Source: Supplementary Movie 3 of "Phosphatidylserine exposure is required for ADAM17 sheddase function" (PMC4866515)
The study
The authors treat several cultured human and animal cell types with agents known to activate ADAM17, which cuts proteins off the cell surface, and examine whether PS in the outer membrane leaflet is related to this activity.

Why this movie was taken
To film human umbilical vein endothelial cells (HUVECs) treated with the calcium ionophore ionomycin (1 μM), for comparison with keratinocytes. Cells were pre-incubated for 15 min before ionomycin was added, with pSIVA in the medium. pSIVA cannot enter intact cells and fluoresces only when bound to lipid bilayers, reporting PS in the outer leaflet (excited at 488 nm, recorded at 520 nm). Live confocal microscope, 60x oil objective, 2x zoom, 37 °C; the methods give one image every 30 or 60 s. Single square panel; the first frame shows a grey transmitted-light-type view, the last is black apart from the labels. Printed clock: 0 to about 1 h 56 min 40 s; the moment of ionomycin addition on this clock is not stated. Scale bar length is not stated.

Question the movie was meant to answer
Does the pSIVA signal of endothelial cells change during ionomycin treatment, and if so when, where and in what pattern?

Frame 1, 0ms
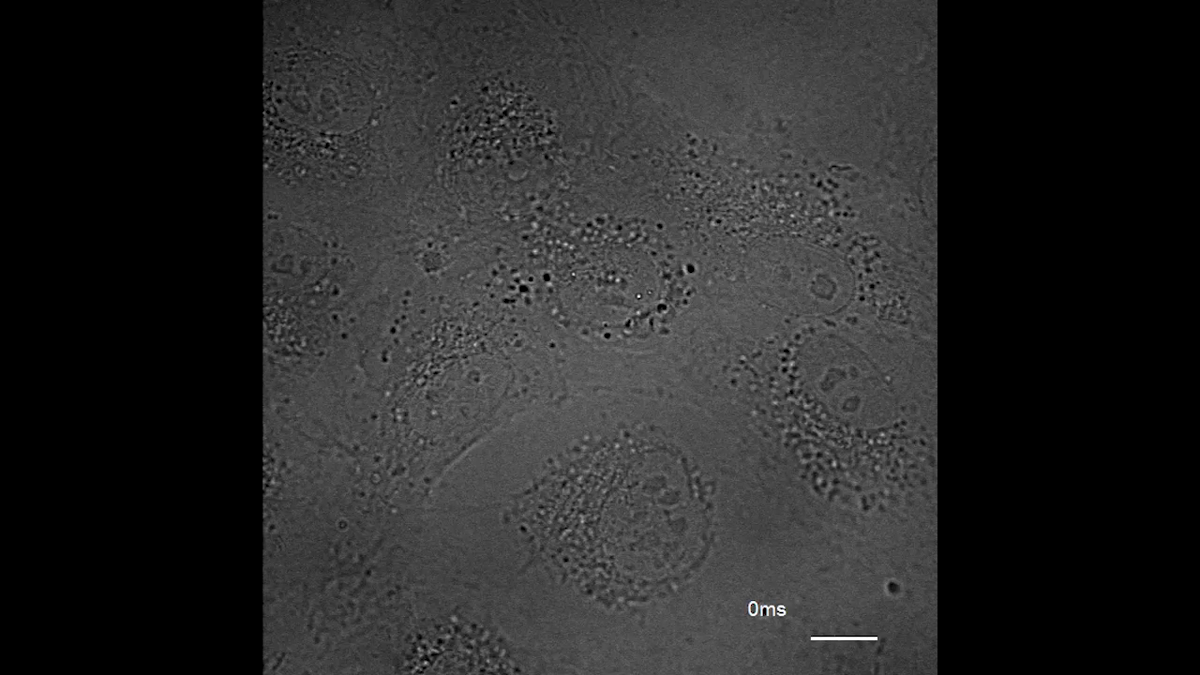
These endothelial cells form a thin, spread sheet, the type of lining that in a vein faces the blood. In resting cells generally, ATP-driven flippases keep phosphatidylserine (PS) in the inner leaflet of the plasma membrane. Ionomycin carries calcium into the cell, and in other cells high calcium switches on scramblases such as TMEM16F and inhibits flippases, so PS reaches the outer leaflet. The study asks whether that exposure is related to ADAM17 activity; here pSIVA, which cannot enter intact cells, would light up only where PS becomes accessible on the outside.

At clock zero the cells look intact and adherent. Their oval nuclei have smooth outlines and distinct nucleoli, and granules crowd around them, leaving the outer cytoplasm so thin that most cell borders are hard to trace. The granules are probably a mixture of mitochondria, lysosomes and lipid droplets, which this label-free contrast cannot separate. The cell near the centre holds larger, denser droplets than its neighbours, perhaps lipid or a sign of mild stress. I see no blebbing, rounding or nuclear condensation, and no recognisable pSIVA signal, though a weak one could be lost in this grey view. Because the time of ionomycin addition is not stated, this is best taken as a probable baseline.

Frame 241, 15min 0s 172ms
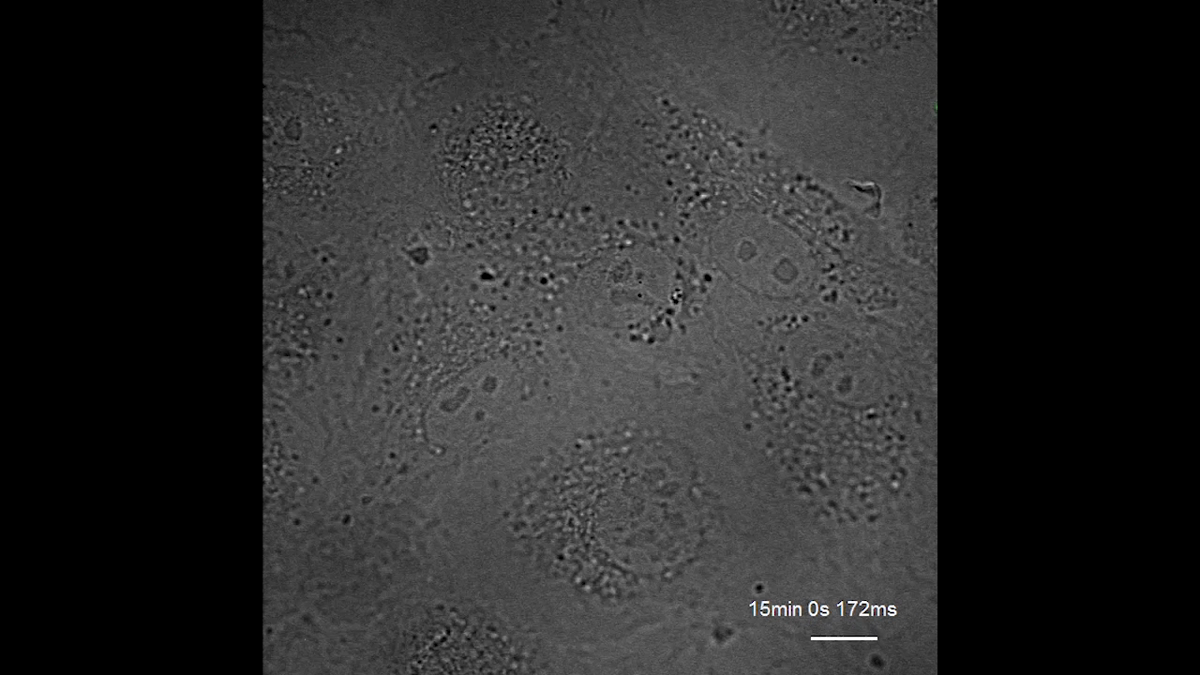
The endothelial cells stay alive, spread and motile through these 15 minutes, without lasting PS exposure that pSIVA can detect on their surfaces. A few pSIVA-positive particles cross the field between 2 and 4 minutes, each at a different place and gone by the next image, so they were probably drifting fragments of dead cells with accessible PS. They also suggest that the probe was already present and working. A speck at the field edge now cannot be assigned to a cell.

Granules keep rearranging around the nuclei, probably through motor-driven transport along microtubules, and a cell is edging into view at the top, as expected in a living monolayer. The nuclei stay oval, with no blebbing or retraction. Nucleoli and granules look sharper or coarser only after one abrupt step between 14.5 and 15 minutes, when the whole field also shifts sideways. That is a disturbance of stage and focus, not swelling, and it fits something being added to the dish. If the clock began with the 15-minute pre-incubation, this is an untreated baseline and ionomycin arrives about now, though the movie does not state it.

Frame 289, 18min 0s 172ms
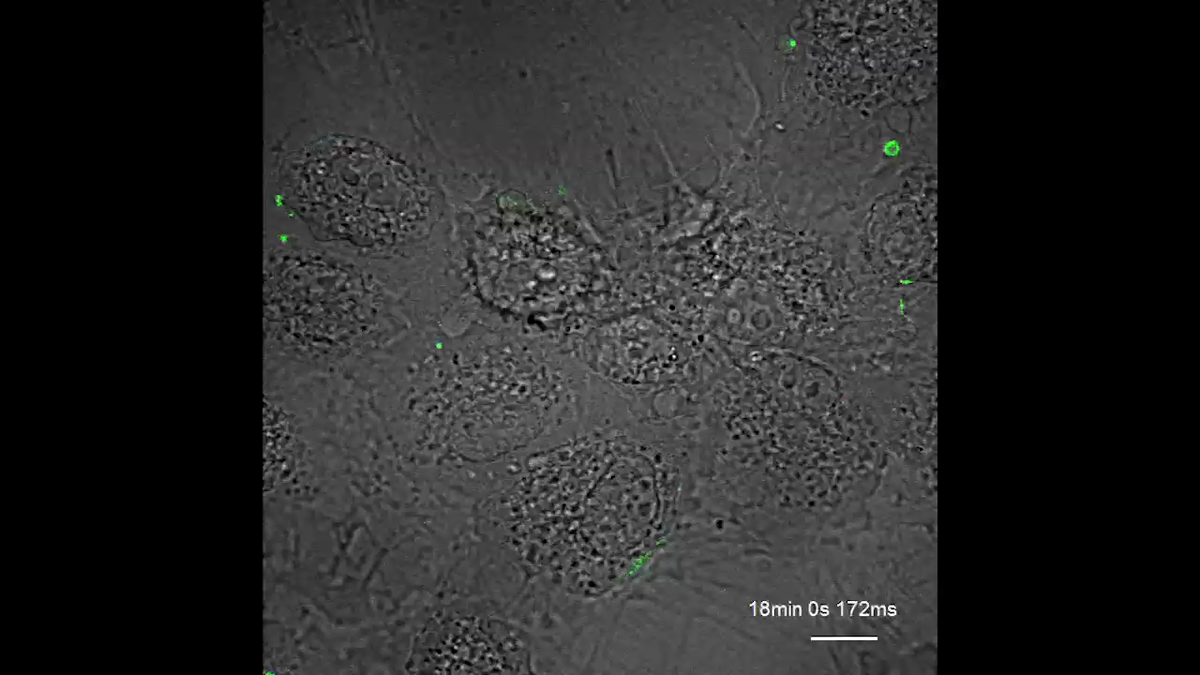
The endothelial cells have abruptly begun to contract and expose PS, which supports the guess that ionomycin arrived near 15 minutes. The first minute changes little. Scattered pSIVA-positive specks then appear, vesicles bulge from the edge of the upper cell left of centre, and by 17 minutes that cell has rounded up. Its neighbours follow, packing their granules around smaller nuclei and leaving thin retraction fibres attached to the substrate. Calcium entry probably drives this through calmodulin, myosin light-chain kinase and actomyosin tension, pulling cell edges inward faster than adhesions let go.

PS exposure is local and uneven. The large lower cell shows pSIVA along one margin from about 16.5 minutes, and this patch persists, whereas fainter rims on other cells come and go. Scramblases may be active only in certain membrane regions, or flippases may still be retrieving PS elsewhere. A bright ring beside the cells on the right is probably a shed PS-bearing vesicle. Most cell surfaces remain pSIVA-negative, so contraction here does not require detectable cell-wide PS exposure.

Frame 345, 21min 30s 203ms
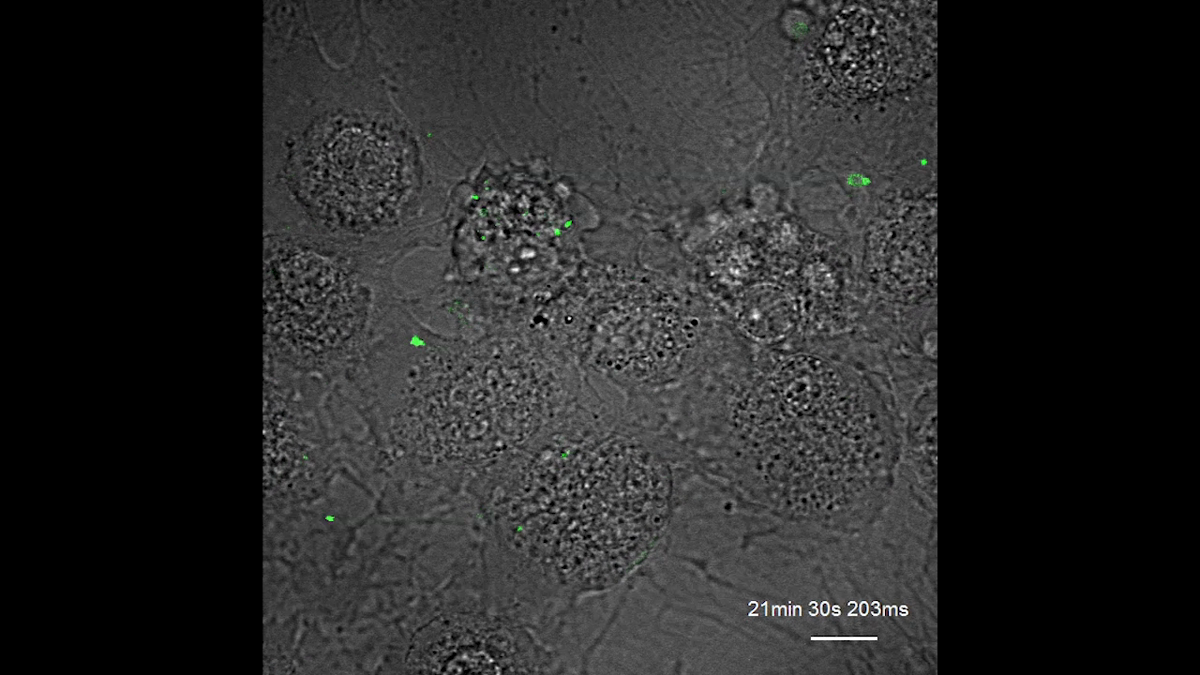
The endothelial cells are moving from contraction into blebbing and visible nuclear change, still without broad PS exposure. Clear, organelle-poor blebs enlarge on the two upper central cells and beside their neighbours. Membrane has probably torn loose from a weakened actin cortex, through calcium-activated calpain and contractile pressure, and fluid then inflates it. Between 20 and 21 minutes, nuclei in the right-centre and lower-right cells gain sharp rims and coarse, beaded interiors, which suggests chromatin compaction under calcium or ionic stress, although a focus shift may add to it.

PS exposure remains patchy. The lower cell's marginal pSIVA patch fades by 21.5 minutes, so it was less lasting than I implied; PS may have been retrieved or shed, or left the optical section. New specks dot the blebbing upper-left-centre cell, while most large blebs lack pSIVA signal, so blebbing alone does not bring detectable PS outward. The drifting pSIVA-positive ring keeps its signal for most of the interval, as expected for a detached vesicle unable to restore lipid asymmetry.

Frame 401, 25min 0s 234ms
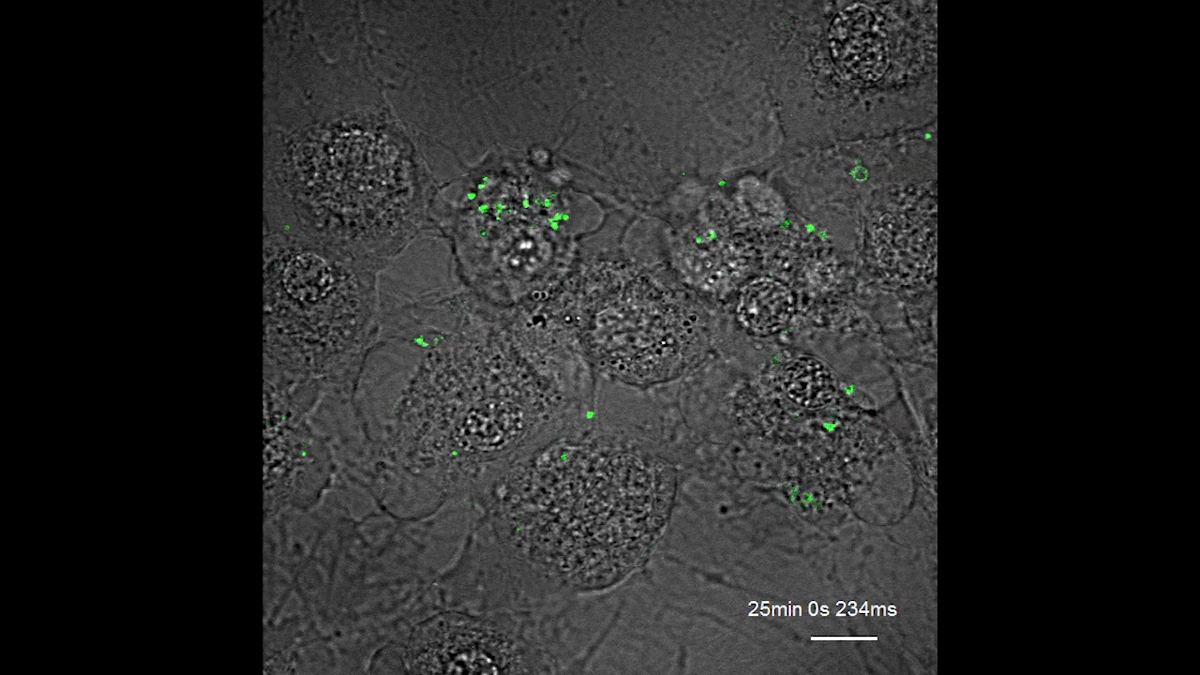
Focal PS exposure is now spreading to more of the endothelial cells, but not all at once. On the upper-left-centre cell, the few pSIVA specks multiply into clusters by about 23 minutes and persist as its ragged outline smooths. The right-centre and lower-right cells then light up almost together, from about 23.5 minutes. The first, already blebbing with an altered nucleus, gains clear spots, while the second gains spots around its organelles and a patch at its lower margin by 25 minutes. In these cells, PS exposure therefore trails the shape changes. The spots may mark local scramblase activity, vesicle shedding or membrane repair, although stuck debris or internalised membrane could contribute.

Large, organelle-free blebs swell from the lower-right and left-centre cells, probably as fluid enters where the cortex has detached. They remain largely pSIVA-negative. Coarse nuclear texture also reaches the left and left-centre cells. No cell shows pSIVA filling its interior membranes, which argues against gross rupture so far.

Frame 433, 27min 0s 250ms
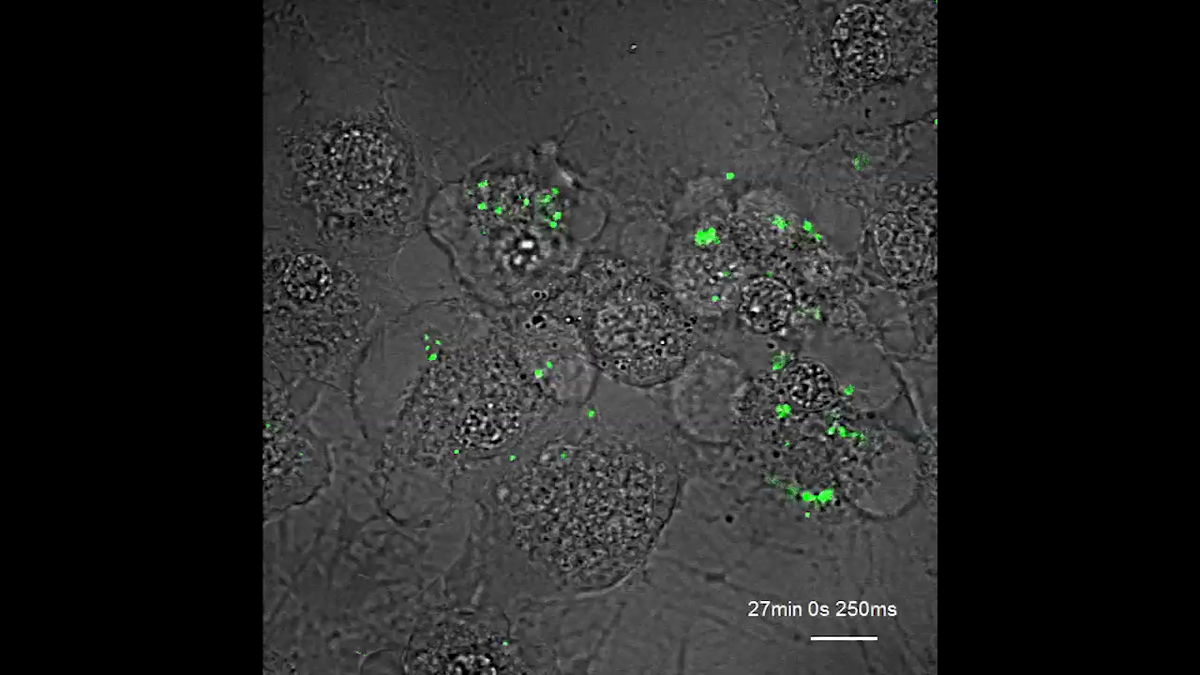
The endothelial cells are now strengthening PS exposure at sites that already existed, more than starting new ones. On the right-centre cell, one small pSIVA spot grows stepwise into a large cluster over two minutes. The lower-right cell's marginal patch condenses into a bright band by 26 minutes and holds, and a faint spot beside its nucleus brightens into a cluster by 27. Growth in place suggests sustained local scrambling, or PS-bearing vesicles accumulating there, more than chance landing of debris. The upper-left-centre cell, which lit up earlier, gains no more spots, so exposure has levelled off there.

Blebbing continues separately: a broad bleb rounds up beside the lower-right cell by 26 minutes and another swells from the upper-left-centre cell, both essentially pSIVA-negative. Their membrane may still retain PS inside, or carry too little to detect. The central and large lower cells stay almost unlabelled, showing how unevenly cells respond. Passing pSIVA-positive particles are probably shed vesicles or fragments.

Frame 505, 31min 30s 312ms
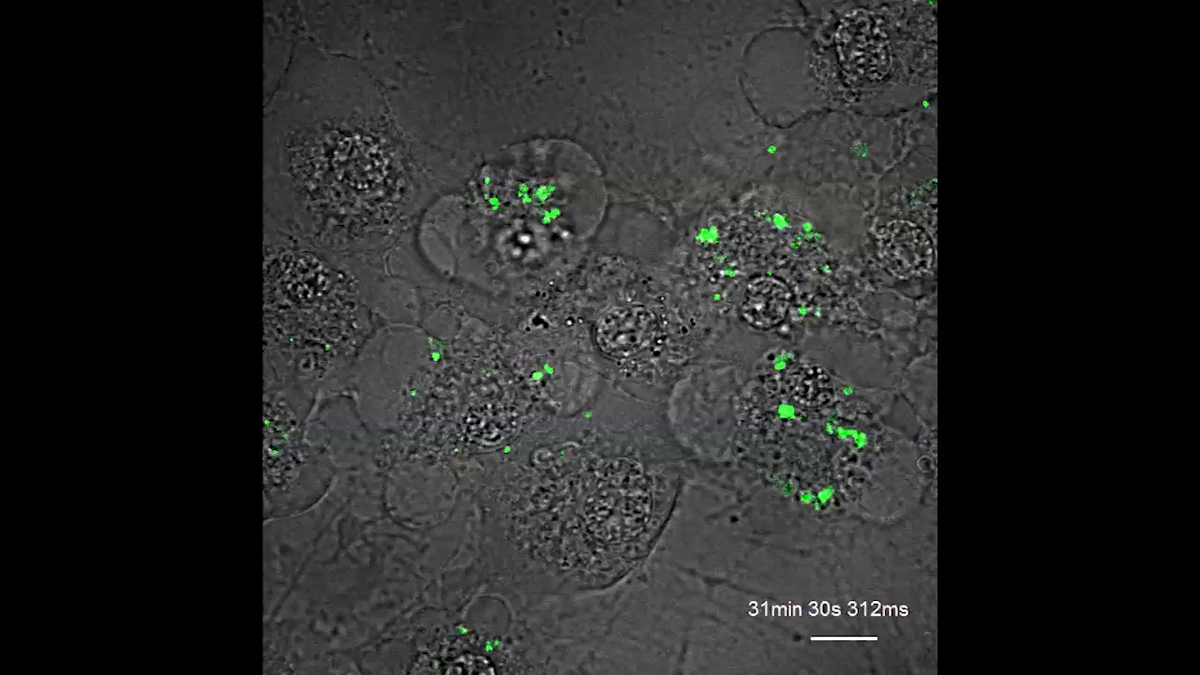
The central and large lower endothelial cells now show nuclear change, still without clear PS exposure. From about 29 minutes the central cell's nucleus shrinks and gains a sharp rim and coarse interior, while its taut, rounded margin fades, probably as cortical tension is lost. The large lower cell's nucleus emerges with similar texture by 31.5 minutes, and so does that of the upper-left cell, which also carries little pSIVA; a focus shift may contribute. Calcium or ionic stress can evidently alter nucleus and cortex before detectable pSIVA binding.

Fluid-filled blebs keep growing: a smooth dome expands over the upper-left-centre cell from 28.5 minutes and another balloons from the upper-right cell, both pSIVA-negative. Where PS is already accessible, pSIVA signal consolidates. The upper-left-centre cell's scattered specks gather into fewer, larger clumps, perhaps as the retracting cortex draws labelled membrane together, while the lower-right cell's clusters grow and then level off from about 28.5 minutes. New spots on the bottom cell from about 29.5 minutes, more spots on the left-hand cells, and a patch on the right-edge cell from about 30 minutes show that exposure is still recruiting cells asynchronously.

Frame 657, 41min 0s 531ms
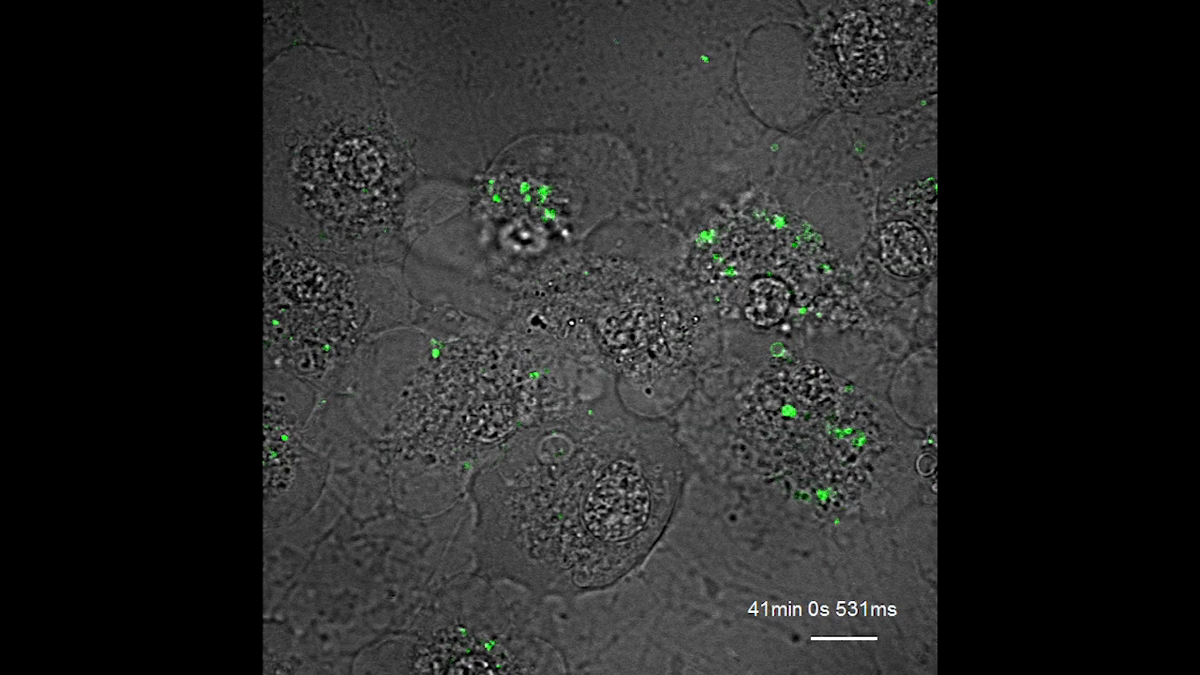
PS exposure in the endothelial cells peaks at about 33 minutes and then declines, while swelling continues. From about 34 minutes the pSIVA clusters on the lower-right, right-centre, upper-left-centre and left-centre cells all dim, mostly without moving, and by 41 minutes they keep only about half to two-thirds of their peak signal. Cells that lit up at different times now fade at similar rates, which suggests a shared cause, such as falling scramblase activity, loss of bound probe or photobleaching. Shedding from single sites could add to it.

At the lower-right cell's upper margin, one cluster dwindles as a pSIVA-positive ring appears beside it, clear by 39 to 39.5 minutes. This is probably a PS-bearing vesicle swelling or budding from that site, which would make shedding one route of loss, though the ring may still be tethered.

The central cell inflates a new pSIVA-negative bleb by 36 minutes, and the upper-left-centre cell's dome broadens as its outline fades, probably as cortical support weakens. The large lower cell starts to swell too: a clear rim widens around its organelles, and a large vacuole-like ring rounds up among them from about 39 minutes. It stays almost unlabelled, and no cell shows broad internal labelling, so gross rupture is still not evident.

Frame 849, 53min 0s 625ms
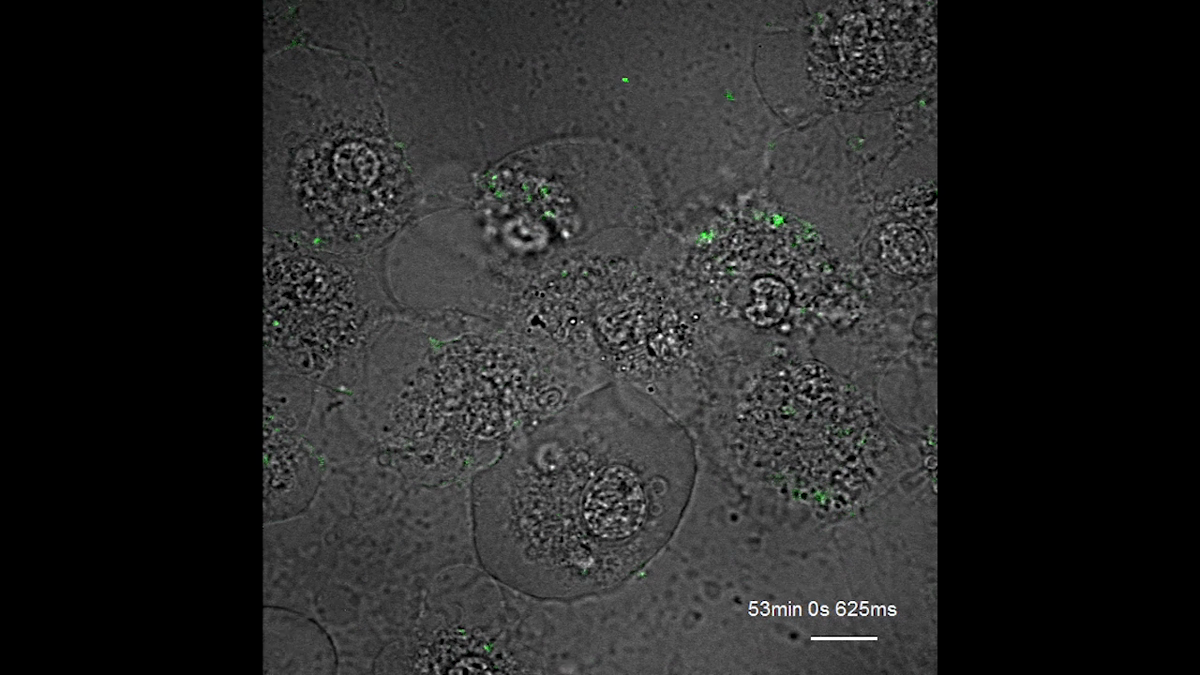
The endothelial cells keep swelling while their older pSIVA clusters fade, so the two processes remain uncoupled. The large lower cell changes most: its clear outer zone expands into a smooth, nearly complete dome by 53 minutes, organelles stay around the nucleus, and small vacuole-like rings join the large one by 47 minutes. Water probably follows ions into a cell whose membrane has come away from its cortex. Its surface remains essentially pSIVA-negative except for a faint spot that appears on its lower margin at about 50 minutes. The central cell's lower bleb loses its outline after 49 minutes as this dome reaches it, so it may have collapsed, merged or been covered.

The lower-right cell's clusters dwindle to faint specks, while two right-centre clusters persist longest. Clusters on separate cells halve about every six to eight minutes, and the nearby ring fades as well, although a detached vesicle should have little means of retrieving PS. That points away from lipid retrieval alone. Photobleaching or loss of bound probe is likely to contribute, but keratinocytes given the same treatment and filmed at the same interval keep their pSIVA outlines for about half an hour, so bleaching is not a full explanation unless the illumination differed. Meanwhile fine pSIVA lines emerge on the left-hand cells' margins, clear by 52 to 53 minutes, so PS is also becoming accessible at new places.

